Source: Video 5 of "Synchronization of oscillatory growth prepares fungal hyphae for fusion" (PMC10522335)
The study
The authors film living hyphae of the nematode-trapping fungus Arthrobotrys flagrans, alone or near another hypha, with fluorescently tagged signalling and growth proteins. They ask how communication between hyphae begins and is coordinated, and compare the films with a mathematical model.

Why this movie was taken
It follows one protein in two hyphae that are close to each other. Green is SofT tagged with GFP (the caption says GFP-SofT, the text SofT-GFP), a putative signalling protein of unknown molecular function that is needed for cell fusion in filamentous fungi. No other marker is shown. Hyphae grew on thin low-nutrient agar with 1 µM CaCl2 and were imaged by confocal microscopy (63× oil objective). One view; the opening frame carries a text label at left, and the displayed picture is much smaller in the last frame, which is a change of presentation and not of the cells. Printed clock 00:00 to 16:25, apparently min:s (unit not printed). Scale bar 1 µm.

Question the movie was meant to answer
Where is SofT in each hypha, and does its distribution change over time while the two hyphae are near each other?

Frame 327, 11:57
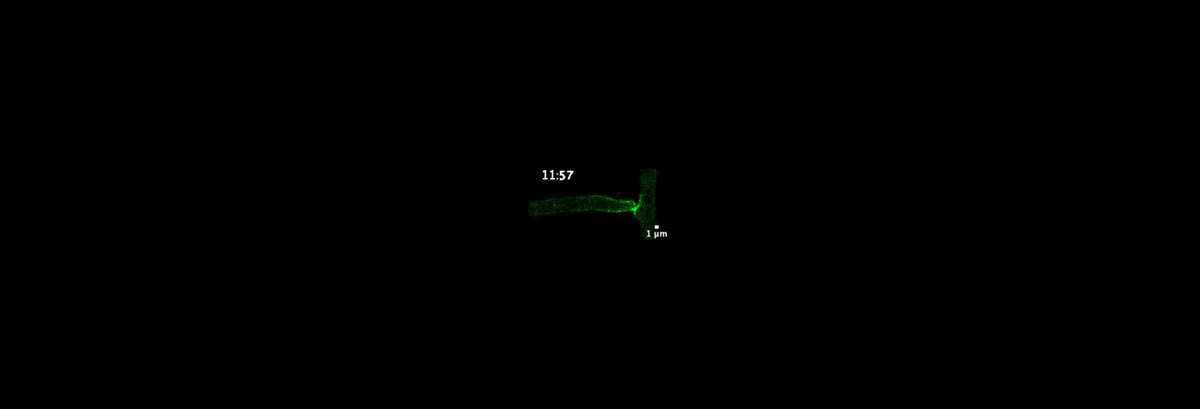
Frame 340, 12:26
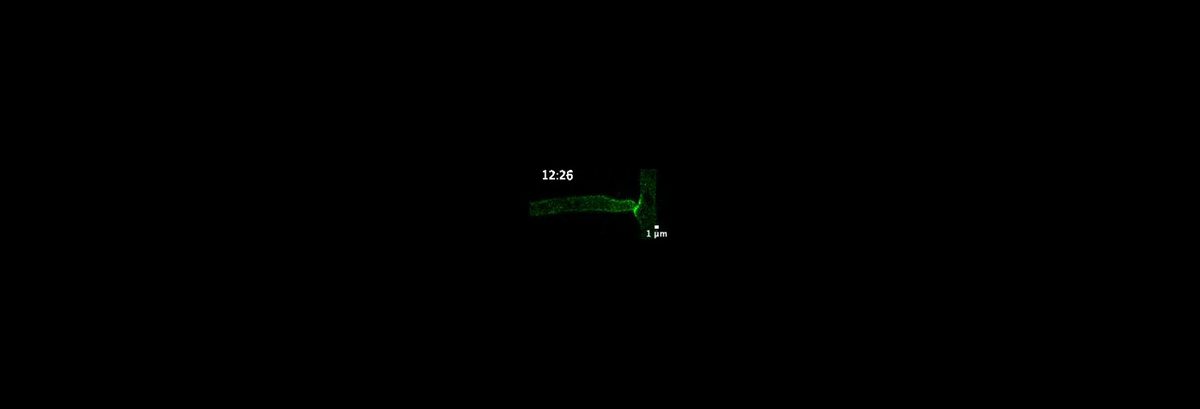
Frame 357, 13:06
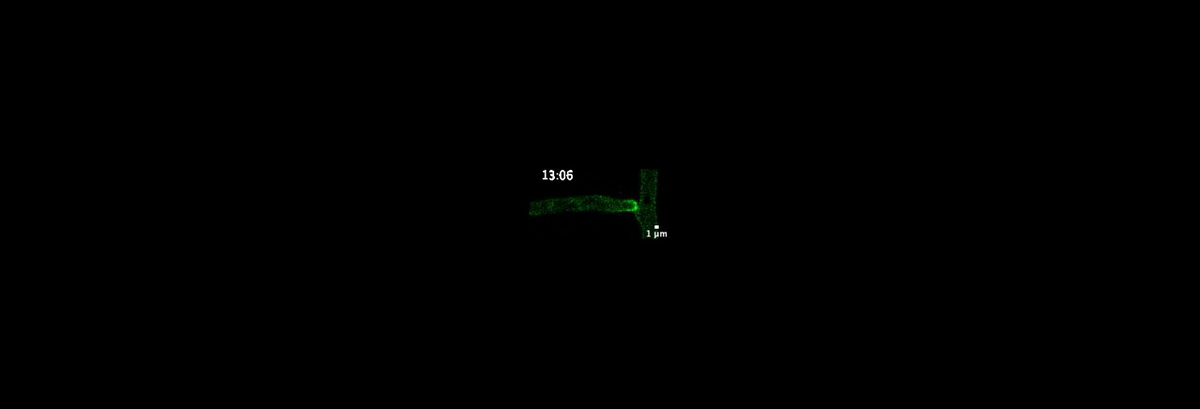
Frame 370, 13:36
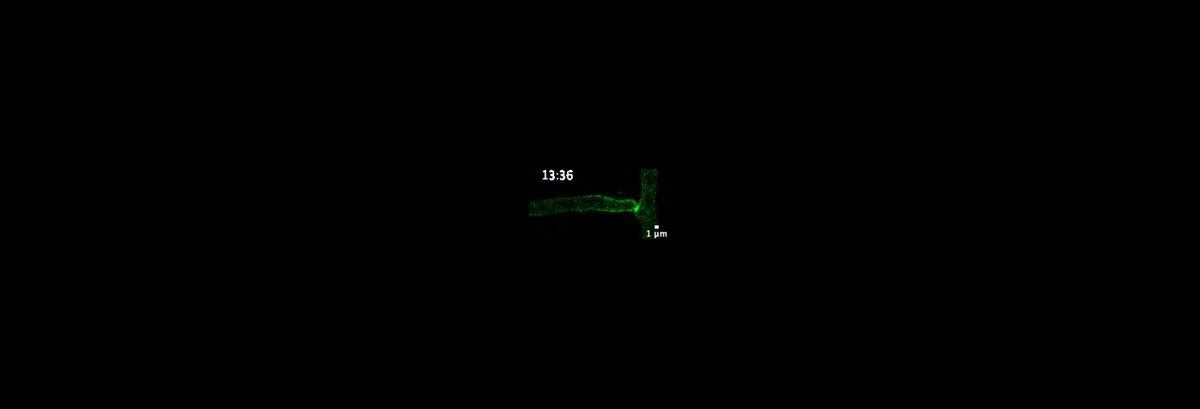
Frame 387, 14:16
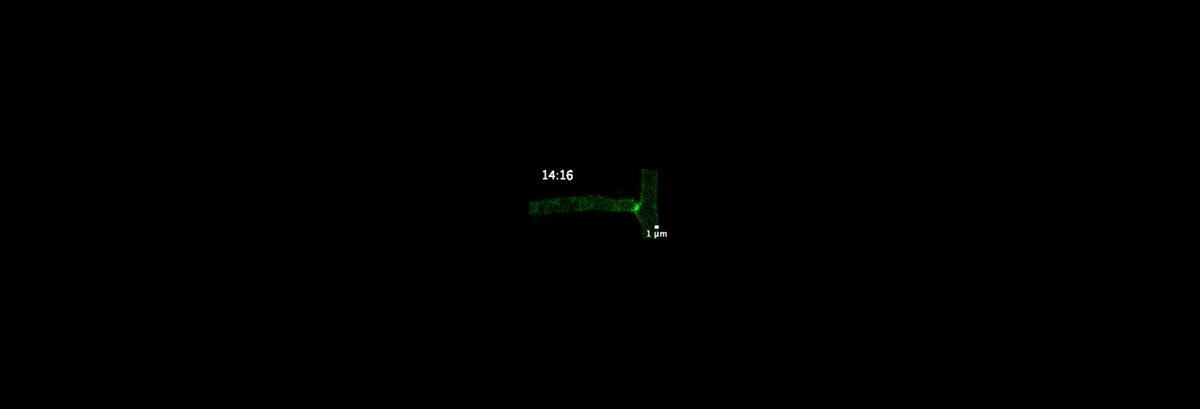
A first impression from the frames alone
Each SofT cycle is a two-stage membrane event: apex first, then more than 10 µm of flank almost at once. Seen: the crescent at the dome (13:06) clears while SofT lines both flanks for most of the visible hypha by 13:36. The flank brightens along its length within 10-20 s with no resolved front, and the interior darkens. The same order appears at 03:19-04:18, 10:07-10:47, 11:17-11:57 and 14:26-15:06. Known: lateral diffusion in a membrane is normally too slow to carry a protein over 10 µm in this time. Inference: a hypha-wide, excitable switch recruits SofT from the cytoplasm, with the apex as trigger, and ends when the free pool is depleted. A plain on/off oscillator confined to the tip does not account for the flank stage. Alternatives are a fast cytoplasmic signal such as calcium, or a front too fast for the roughly 10 s sampling.

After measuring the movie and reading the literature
SofT reaches the tip before the sides
In two of two fungal hyphae approaching a partner, but not in one hypha growing alone, the signalling protein SofT on average builds up at the very tip about half a minute before it lines the sides, while its level inside the hypha falls.

What could not be tested comes first. No movie I opened has a membrane dye, bleaching or second-scale sampling, and the calcium movies were not opened. The proposed excitable switch, its apical trigger and its end by exhaustion are therefore untested, and a solo hypha speaks against the apex as a necessary trigger.

SofT leaves the cytoplasm and coats the membrane about every 100 s as a hypha approaches a partner. The described frames are right: a crescent at the dome by 13:06, both flanks outlined and the interior darker by 13:26-13:36, diffuse by 14:16. Ten flank events occur, two of them weak. The apex comes first in 6 of 10, by eye from the traces, so "each cycle" is too strong.

On average, before contact, the outermost micrometre leads interior depletion by 32 s and the next by 20 s, while 3.5-14 µm follows within 3-7 s. True brightening reaches only 10-12 µm; behind that the outline is mostly contrast, because the interior dims.

That dimming extends some 20 µm. Early on it is at 0.75-0.95 of its near-tip size, depending on the reference bin, and 9 s late. This is less attenuated than a diffusive drain predicts at plausible diffusion rates. Later it falls to 0.62 with delays of 13-18 s, which fast diffusion could explain. Totals suggest part of the rear SofT goes to nearby membrane and the front imports some; this assumes a cylinder and linear display.

Focus change is unlikely in Video 4, where chitin synthase does not follow SofT. It is not excluded in Video 8, where MakB at the apical edge co-varies with SofT (r 0.36-0.60).

The flank signal is seen in 3 of 4 other movies opened. The apical lead appears in Video 8's dialogue (30-37 s at 1-3.5 µm; the outermost micrometre is ambiguous) but not in solo Video 1. That makes 2 of 2 approaching hyphae and 0 of 1 solo, too few to assign the apical stage to communication.

The paper pictures flank lining (Fig. 1a,e) but plots this film only in a 3x3 pixel box at each apex (Fig. 3b). In the parts I read, neither it nor the Neurospora work describes the order or the depletion. The search was short, and several figures that include SofT remain unopened.

Fast imaging with calcium and membrane reporters, in several solo and paired hyphae, would decide it.

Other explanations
1. Tip sink plus fast cytoplasmic diffusion, rear outline being contrast (about 30%). For: no absolute rear brightening; net import near the tip; late-phase and Video 1 decay and delay; Video 1 rear totals of 8.5-12.6 against 13.5-15.4 for pure loss. Against: early-phase amplitude and rear total of 9.4.
2. A fast front or cytoplasmic signal such as calcium from the apex (about 30% as cause; compatible with the best reading). For: Video 8 dialogue lags 0, +2.3, +6.1 s at 6.5, 9.6, 13.8 µm; the paper shows SofT recruitment needs external calcium. Against: lags are at or below the sampling interval; in Video 1 no apical lead.
3. Lateral membrane spread from the apex (about 5%). Disfavoured by near-simultaneous 3.5-14 µm rise and interior loss.
4. Focus, display or bleed-through (about 8%). Disfavoured by Video 4 ChsB and by the main-movie receiver; not excluded in Video 8, where MakB at the apical edge co-varies.
5. Vesicle traffic rather than a cytosol-membrane switch (about 10%). Not resolvable here.
(Rivals 2 and 5 can overlap with the best reading, so the figures do not sum to 100.)

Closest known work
Nearest opened: PMC10522335 (source). Same: oscillating, alternating membrane recruitment, periods 104-140 s, calcium dependence, flank lining in pictures, cytoplasm-to-docked pool in the model. Left as new: average apex-to-flank order in 2 approaching hyphae, its absence in 1 solo hypha, and interior depletion along about 20 µm.
PMC13075794 (N. crassa EOP-1, opened by passages): SO moves from cytoplasm to tip membrane and back in antiphase; EOP-1 oscillates alone too. Differs: about 8 min cycles; no flank stage in the passages read.
PMC4238974 (HAM-5, abstract opening only): SO alternates with MAK kinases at tips.
PMC7464287 (fission yeast Cdc42 model, abstract opening only): membrane oscillation with a limiting pool; different protein and organism.

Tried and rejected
Per-event half-rise times by 2.5 µm segment: scatter -31 to +26 s, no front speed. Whole-film apex box against flank: 37 s, r only 0.41, so order was restricted to before contact. Early lag of the outermost micrometre: zero-lag r 0.04. Late amplitude ratios near the tip are unreliable after contact. First Video 1 crop missed the hypha and was redone.
Video 8: a bright particle and mask jumps contaminate times before about 30 min. For what they are worth, its monologue and transitory windows give no consistent apical lead (0-1 µm +12 s r 0.29 and +0.3 s r 0.36). In the 30-50 min window the 0-1 µm lag sits at the search limit (+68 s, ambiguous by one cycle); 1-2 µm is -37 s (r 0.67) and 2-3.5 µm -30 s (r 0.58). Flank-zone interior leads the flank edge there by 10-19 s, unlike the near-zero ratio lag in Video 5. An earlier version of this report wrongly listed Video 8 MakB as a clean focus control; its apical edge correlates 0.36-0.60 with the SofT flank.

